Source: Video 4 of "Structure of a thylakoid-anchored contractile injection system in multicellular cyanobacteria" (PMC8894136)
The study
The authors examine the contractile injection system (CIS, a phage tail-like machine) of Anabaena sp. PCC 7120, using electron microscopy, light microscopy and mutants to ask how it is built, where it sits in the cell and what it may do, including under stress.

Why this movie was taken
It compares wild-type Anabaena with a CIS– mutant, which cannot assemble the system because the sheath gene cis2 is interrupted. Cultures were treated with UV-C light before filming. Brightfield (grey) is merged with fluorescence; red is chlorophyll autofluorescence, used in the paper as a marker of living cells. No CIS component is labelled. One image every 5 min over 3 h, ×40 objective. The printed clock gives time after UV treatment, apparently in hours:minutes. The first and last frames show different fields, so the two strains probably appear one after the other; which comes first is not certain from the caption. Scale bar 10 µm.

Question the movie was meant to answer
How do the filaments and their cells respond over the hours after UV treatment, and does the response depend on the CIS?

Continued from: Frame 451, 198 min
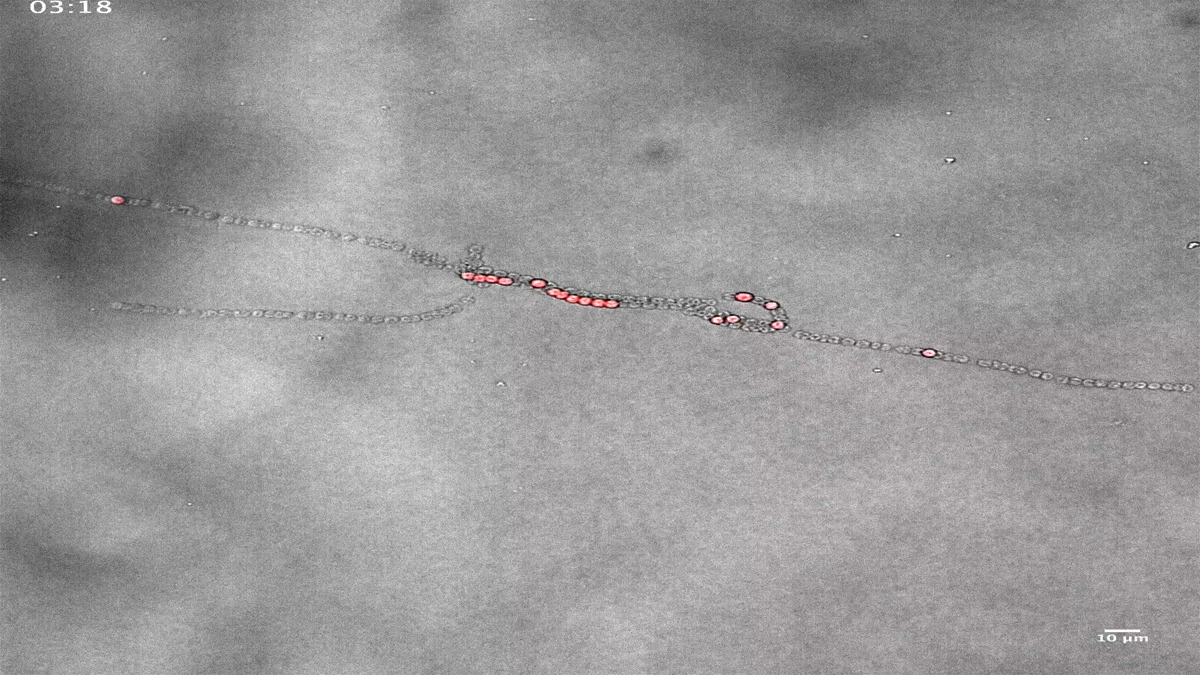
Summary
Anabaena grows as chains of photosynthetic cells, and chlorophyll fluorescence reports which cells keep their pigment. UV-C damages DNA and photosystems during exposure, yet cells collapse only after a delay (times after UV, from the printed clock). The wild type, shown first and named in the opening title, has no clear death until 50 min. One filament then lyses in patches and is largely empty by 1 h 20 min in its outer arm. The other filaments begin to break from about 1 h 50 min, and by 3 h 15 min islands of pigmented cells remain among ghosts. In the CIS– mutant, chains are whole at 28 min, the first cell empties by 33 min, most of the single arms empty by 1 h 18 min, and most of the paired stretch and loop by about 2 h. A few survivors persist to 3 h 18 min. Individual cells lose chlorophyll abruptly, often beside earlier deaths, leaving narrower ghosts in a row.

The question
The movie answers partly. It clearly shows the response: delayed, patchy and eventually extensive lysis (wild type: 00:20, 01:20 and 03:15). It also shows that lysis and ghost formation do not require a functional CIS, because the mutant undergoes both (00:48 and 03:18). Timing differs: the mutant starts about 15 minutes earlier, its chlorophyll-bearing area is halved by about 1 h 15 min against about 3 h in the wild type, and it ends with about a tenth of that area against about a quarter. That could mean that the CIS delays death, but one field per strain cannot exclude differences in UV dose or physiology. With no CIS label, the movie cannot show whether contraction contributes to wild-type lysis.

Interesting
Death tends to follow a chain and often spares touching filaments for a time (wild type, 01:20). A signal through septal junctions, or sister cells sharing damage, could explain this. I am confident of the pattern but not its cause. Septal-junction mutants and laser killing of single cells would test it.

Lone cells keep chlorophyll among ghosts, including one in the mutant's long arm for more than two hours without dimming. They may have less damage, better repair or sealed junctions; in other work many nitrate-grown Anabaena cells do not exchange dye with their neighbours [PMC7845620]. Heterocysts seem unlikely, since they usually fluoresce weakly. Survival of pigment is clear; viability is not. Membrane-potential dyes, calcein recovery after bleaching and regrowth would test these ideas.

Ghosts persist for two hours or more, but what holds them together is not visible here. The study's tomogram of an Anabaena ghost cell shows thylakoid sheets still present, with CIS particles on the outermost one exposed to the environment, so a ghost may be a thylakoid body whose envelope has failed, and loss of chlorophyll signal need not mean loss of thylakoids. I am confident of persistence, less so that mutant ghosts are built the same way. Cryo-tomography of timed ghosts from both strains, with peptidoglycan and membrane labels, would show which layer fails first.

